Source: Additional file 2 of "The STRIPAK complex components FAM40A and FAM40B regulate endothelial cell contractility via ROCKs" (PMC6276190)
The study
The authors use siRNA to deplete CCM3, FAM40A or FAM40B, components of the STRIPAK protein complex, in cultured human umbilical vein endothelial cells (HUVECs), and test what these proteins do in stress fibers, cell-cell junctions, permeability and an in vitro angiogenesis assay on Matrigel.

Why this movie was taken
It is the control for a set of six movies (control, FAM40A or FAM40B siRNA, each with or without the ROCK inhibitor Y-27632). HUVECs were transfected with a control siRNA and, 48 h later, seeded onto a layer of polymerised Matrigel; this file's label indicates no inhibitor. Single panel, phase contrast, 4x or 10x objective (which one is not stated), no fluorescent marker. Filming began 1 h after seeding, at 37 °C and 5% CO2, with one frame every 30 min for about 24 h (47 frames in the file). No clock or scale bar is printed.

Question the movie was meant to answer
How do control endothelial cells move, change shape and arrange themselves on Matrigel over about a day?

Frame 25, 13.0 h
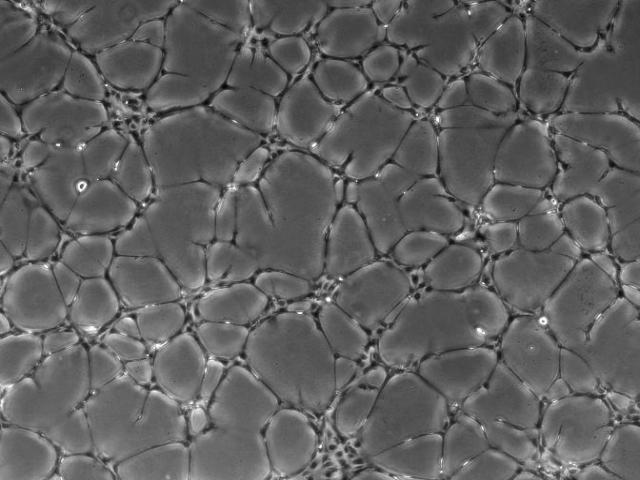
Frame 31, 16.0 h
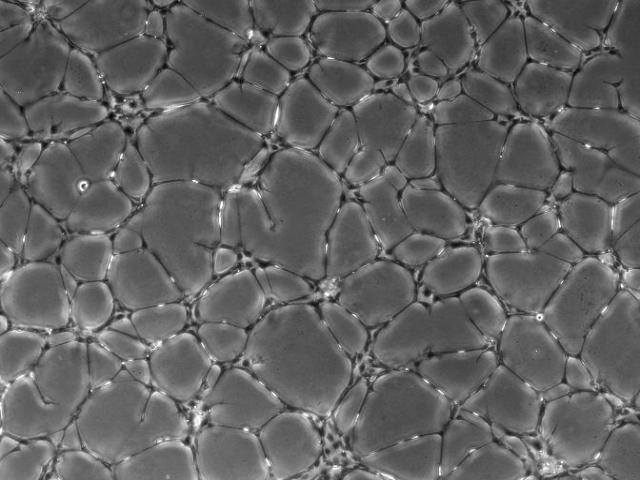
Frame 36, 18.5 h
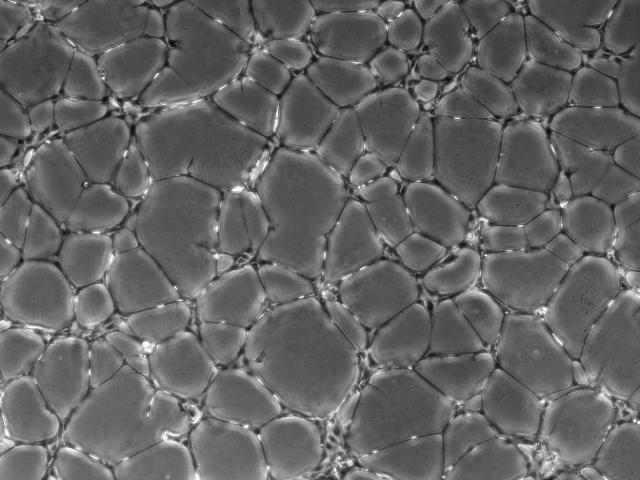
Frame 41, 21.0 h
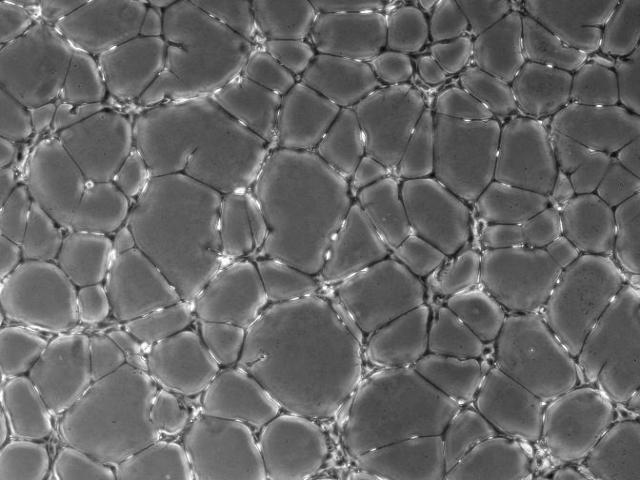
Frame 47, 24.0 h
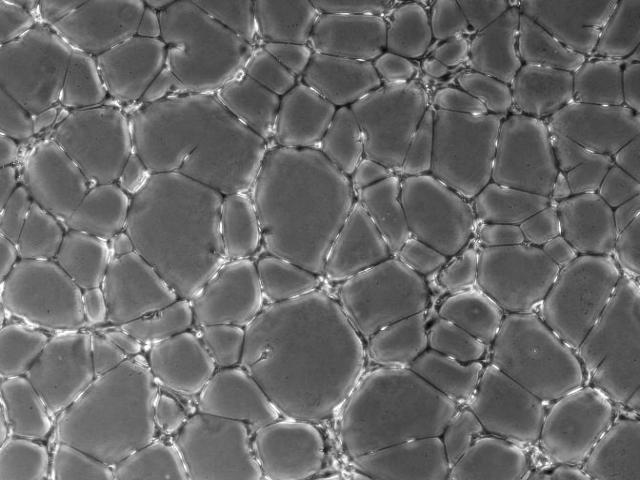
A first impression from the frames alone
A tiny three-sided loop survives while a larger four-sided neighbour keeps shrinking. Frames: from about 14–15 h a very small triangular loop sits where three cords meet. It loses some area by about 18 h but is still open at 24 h. Close by, an initially much larger loop narrows steadily from a rounded polygon to a thin upright slot. Established: in an ideal foam, side number governs loop growth, and three-sided cells vanish fastest. Inference: loop fate here may depend on whether the bordering cords can zip together, or on anchorage of their vertices to the gel, rather than on size or side number. This is a concrete counterexample to the foam-like reading in the summary.

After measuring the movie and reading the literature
Tiny cell loop shrinks but is not closed
In a net of blood-vessel cells on gel, one tiny gap stayed open to the end, but it lost about 40-50% of its area, really has four borders rather than three, and three other tiny gaps closed, so it does not by itself contradict the usual rule that small gaps vanish.

The test this claim most needs, side number against area change for every loop, could not be run reliably, and no second untreated control movie exists. What could be measured goes partly against the claim.

Control endothelial cells on Matrigel form cords around cell-free loops. A tiny loop was said to survive as a triangle while a larger four-sided neighbour shrank, against foam behaviour. Both loops exist and the stage is steady. The neighbour loses 53-64% of its area between 14 and 24 h depending on method, ending as a slot. The tiny loop loses 39-48%. Their relative rates match until 19 h; then the neighbour loses 36-44% and the tiny loop 12-22%. Two outlines show the tiny loop flat from 20 h; hand outlines still fall. It is outlined at 24 h, though its interior brightens and covering cannot be excluded.

The topology was misread. The tiny loop keeps four corners, one side becoming short, and the neighbour changes its corner number. The pair is therefore not a clean counterexample to a side-number law.

Nor is the tiny loop an escape from the size trend. Of four tiny loops followed for closure, three closed. Among 21 hand-matched persisting loops it is the second fastest relative shrinker. All 3 of those starting below 1000 px2 shrank, against 4 of 18 larger ones; the overall rank correlation is weak (0.30, p=0.19) because closed loops are left out and larger loops vary. The odd one is the neighbour: 4 of 5 loops of similar starting size grew. It narrows between a left loop that grew and a right loop that did not shrink. This suggests squeezing by shared cords, but the cause is inferred: phase contrast shows no tension, anchorage or junctions. One late triangle elsewhere has nearly unchanged area at 14 and 24 h, the best single hint against a foam rule, but it is one loop.

In the five treated movies no areas were measured; tiny loops stayed open for hours in one.

The source paper counts loops per field (Figs 2c and 7) and follows no single loop. The nearest paper opened already describes small lacunae shrinking and disappearing in simulated networks; a mechanical account of Matrigel patterning is also published. What remains is a single slowed loop in one field: real, modest, and mostly ordinary remodelling.

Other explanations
1) Foam-like law, growth set by side number. Needed test: side number regressed on area change for all loops; not run, because corners are ambiguous where cords are bundles and the automatic segmentation missed thin cords. Against: A loses about 1080 px2 while T, with no more sides than A, loses 220-350; one loop that looks triangular late (about x355,y240) has 2276 and 2397 px2 at frames 27 and 47. That is 1 triangle, measured at two times, rounded early with a kinked left border. Likelihood 0.1; disfavoured, not excluded.
2) Cord zipping or vertex anchorage decides fate, irrespective of size or sides (the reader's inference). For: A's side borders approach each other; T slows late. Against: 6 of 6 tiny loops shrank or closed, so size is not irrelevant. Needs ablation or actin/VE-cadherin imaging; cannot be run. Likelihood 0.15.
3) T is optically open but covered or filled late. For: brightening and faint cord. Against: outline still visible at 24 h. Needs fluorescence. Likelihood 0.1.

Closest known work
Nearest: PMC2528254 (opened, passages). It says lacunae in Matrigel endothelial networks gradually enlarge, and that in its simulations smaller lacunae shrink and disappear while larger ones subdivide. Same: the trend found here. Left as new: only that one tiny loop slowed and was open at 24 h while one mid-sized neighbour was squeezed.
PMC6834294 (opened, passages): Matrigel patterning as contractility-driven elastoplastic creep; holes enlarge and merge when cords break, cells and gel move together. Its remaining small holes are attributed to ongoing nucleation, so they are not evidence of arrested loops. Same: mechanical cell-gel account; differs: population statistics, and hole expansion rather than closure.
PMC12074657 (opened, few passages): compares lacuna dynamics in vitro with models; its cell elongation model fits best, with branches not very mobile. Differs: no single-loop or side-number analysis in the passages read.
No paper testing a side-number law in such nets was found in the searches, which cover only titles and abstracts.

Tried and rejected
Whole-field segmentation missed thin cords and merged loops; not used. Seeded watershed leaked or collapsed in some frames (A at 29 and 33; T at 25, 26, 28, 44 and 45); those values discarded. Polar outlines round off corners and underestimate T; the largest loops' outlines are rough. A has no hand outline. A second pair that might have been meant (tall loop, with tiny loop at x222,y262) was checked: that tiny loop closes by frames 39-41, against the claim. My first draft treated size as secondary and did not report that T is the second fastest relative shrinker; corrected here.

